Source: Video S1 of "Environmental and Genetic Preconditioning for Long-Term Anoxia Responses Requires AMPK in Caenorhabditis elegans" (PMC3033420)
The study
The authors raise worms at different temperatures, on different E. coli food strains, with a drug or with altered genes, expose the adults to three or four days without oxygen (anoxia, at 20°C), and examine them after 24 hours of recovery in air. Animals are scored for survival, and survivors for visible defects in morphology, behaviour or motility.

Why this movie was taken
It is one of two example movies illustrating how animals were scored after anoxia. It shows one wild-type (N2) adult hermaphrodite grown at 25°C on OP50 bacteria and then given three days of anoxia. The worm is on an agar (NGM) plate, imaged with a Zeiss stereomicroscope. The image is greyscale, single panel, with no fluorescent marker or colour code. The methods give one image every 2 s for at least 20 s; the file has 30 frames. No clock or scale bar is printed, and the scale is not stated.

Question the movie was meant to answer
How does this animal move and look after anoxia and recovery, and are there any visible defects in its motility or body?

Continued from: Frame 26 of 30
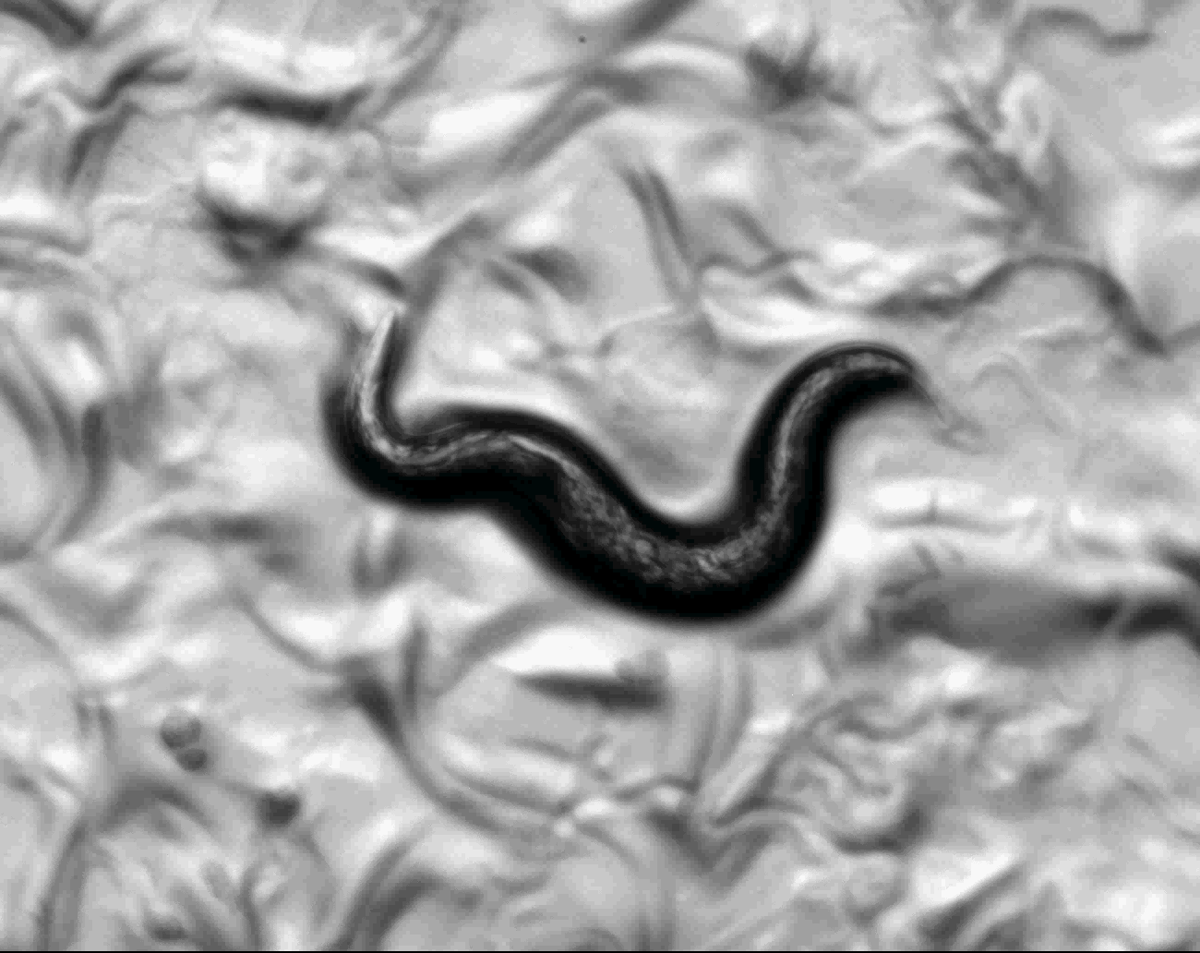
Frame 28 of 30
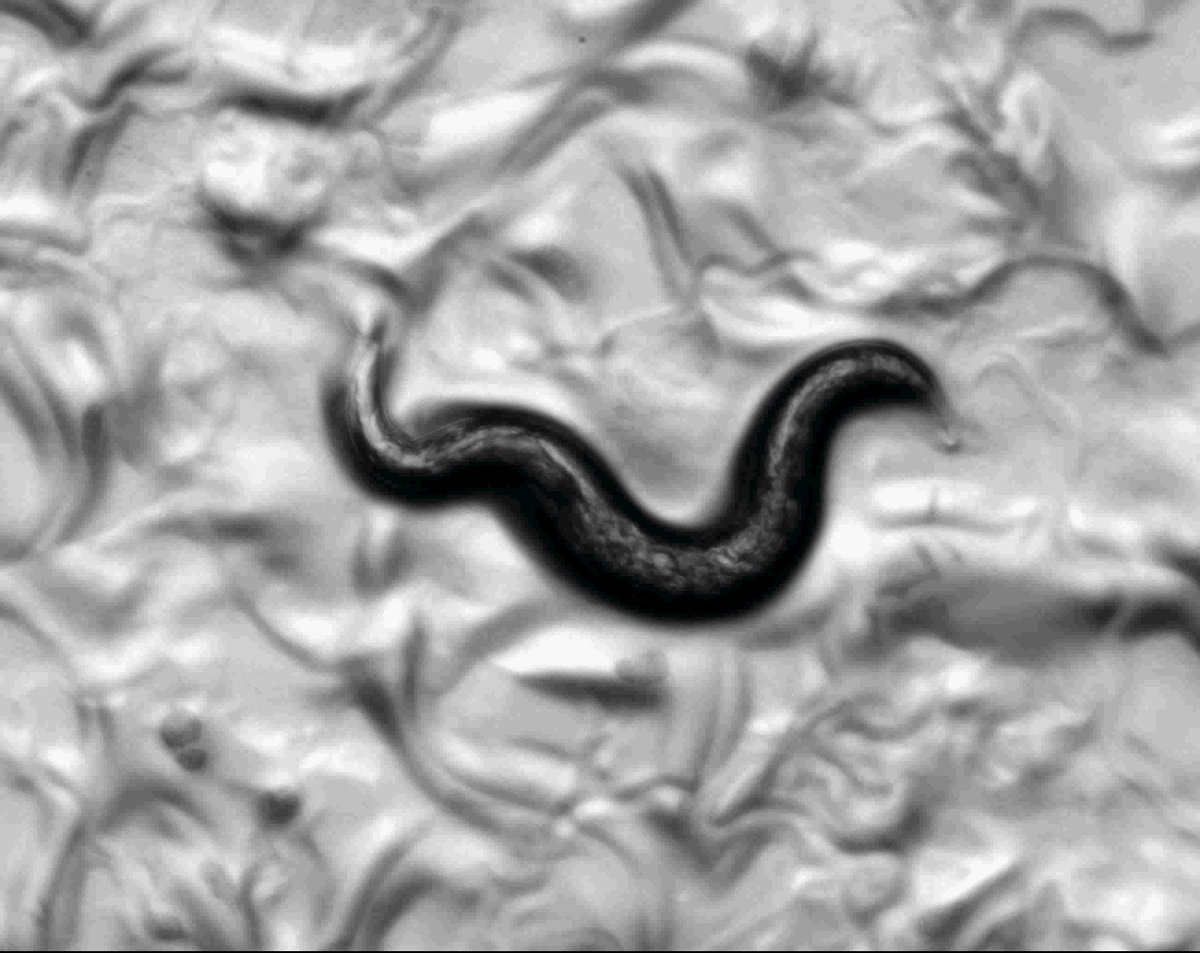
The worm keeps crawling weakly in the same direction, so motor drive and muscle in several body regions have stayed active for about 12 s of nominal time. Mid-body granules shift by similar steps in both intervals, about 2.5% of body length in total, while the bends stay nearly fixed and the trailing end withdraws. The speed has hardly changed since the bout began, which means the drive is low but steady. The fine tip of the leading end swings inward as the thicker body behind it advances, which probably deepens the bend there.

That slender, translucent tip looks more like the whip-like hermaphrodite tail than a blunt head, and granular gut or gonad contents reach close behind it. If so, this is a slow reversal, which in C. elegans is driven mainly by A-type motor neurons under AVA command interneurons [PMC5780044]. The identification is tentative because no pharynx is clearly visible. Sustained movement makes isolated twitching less likely, but its slowness still fits weak drive, impaired muscle or both. The body shows no new gross defect.

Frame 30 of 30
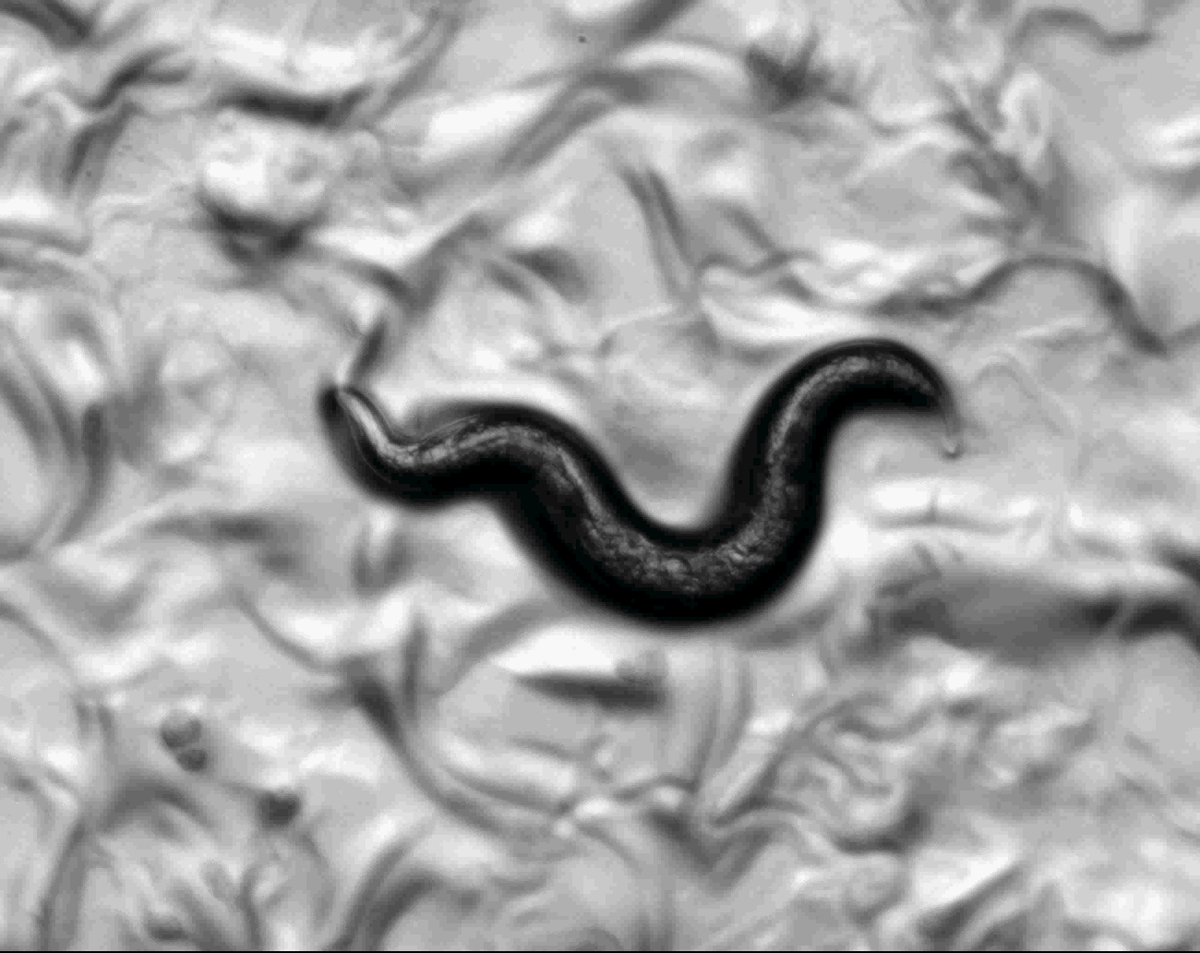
The worm's crawl nearly stops at the end of the movie. The mid-body advances about 1.2% of body length in the first step, at the earlier pace, but only about 0.3% in the last, while the bends stay nearly fixed. Motor neurons and body-wall muscle have therefore sustained a slow, coordinated output for about 14 s before slowing sharply in the final 2 s. Whether this is another pause or a change of direction cannot be known.

The trailing end withdraws much farther than the mid-body, by roughly 6% of body length and mostly in the first step, and its terminal bend flattens, leaving a mark on the agar. Muscle there has probably changed the local bend and perhaps shortened the region, although the mark makes the exact earlier tip position uncertain. This end now looks blunter than the slender leading tip, which modestly supports a tail-first reversal, although no pharynx is clearly visible.

Overall, the worm is alive and retains coordinated movement, but long stillness and slow, intermittent crawling suggest impaired motility. Motor drive, muscle damage or both could be responsible, and the movie cannot separate them from prolonged quiescence. The visible outline shows no gross body defect.

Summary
Worms crawl when motor neurons alternately excite and inhibit body-wall muscle on opposite sides, so that bends travel along the body and push against the agar. This adult did so only in brief, weak bouts (times assume 2 s per frame). It slid about 1% of its length along its own bends, mostly in the first 4 s. It then held its posture, with no travelling wave, until about 42 s. During this stillness its two ends crept slowly apart, lengthening the body by about 1% at a falling rate, and contents near the lowest bend rearranged briefly at about 22–28 s.

From about 42 s it crawled slowly in the same direction at about 0.6% of body length per second, then almost stopped in the last 2 s. The mid-body threaded through nearly fixed bends, the bend near the leading end deepened, and the trailing end withdrew, leaving a mark on the agar. Nerve and muscle in several regions therefore still produced coordinated output. The whip-like leading tip is probably the tail, which would make this a reversal. Total progress was roughly a tenth of body length, and no full wave crossed the body.

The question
The movie answers this partly. The worm is alive and moves without external touch visible in the frames. Its posture is smooth, and frames 22–29 show slow but coordinated crawling. Its outline shows no obvious bulge, kink or rupture, although dark refracted edges hide internal tissue.

Motility looks reduced. In the paper's companion movie, a worm grown and deprived of oxygen in the same way, and scored as unimpaired, turns, reverses and crawls throughout. Typically it vacates about 12% of its own outline between frames, against about 0.4% here and at most about 7% during the late crawl. As that movie is the unimpaired example, this one is probably the impaired example, but that is an inference. One pair of worms cannot exclude a spontaneous pause or quiescence, and neither movie includes a touch test or an animal spared anoxia. Coordinated movement survives here, but fully normal motility is not shown.

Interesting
1. The worm moved in two bouts about 40 s apart, both in the same direction. This could reflect intermittent motor drive, quiescence or the defecation cycle. In other work that cycle lasts 50–60 s and backward movement is more likely after its posterior contraction [PMC4657007], but no such contraction is evident here. Confidence is low, also because the first bout may have begun before the movie. Longer recordings with calcium imaging of motor neurons, muscle and intestine would separate these.

2. The crawl is probably tail-first, suggesting that the reversal circuit (A-type motor neurons and AVA [PMC5780044]) still works. Confidence is moderate to low, because no pharynx is clearly visible. Higher magnification would identify the head, and activating AVA and AVB separately with light would show whether backward drive recovers better than forward drive.

3. During the stillness, the blunter end, if it is the head, showed no clear side-to-side foraging, and the body slowly lengthened. That could mean sleep-like quiescence, a stop command such as that of the RIS neuron, which halts crawling while muscle tone holds the posture [PMC6736843], or weak motor output with slow relaxation. Confidence is low, since sampling every 2 s could miss fast movements. Fast video of nose movement and pharyngeal pumping, with gentle touch and untreated controls, would test this: a sleeping worm should rouse promptly to touch, whereas an impaired one should stay slow.

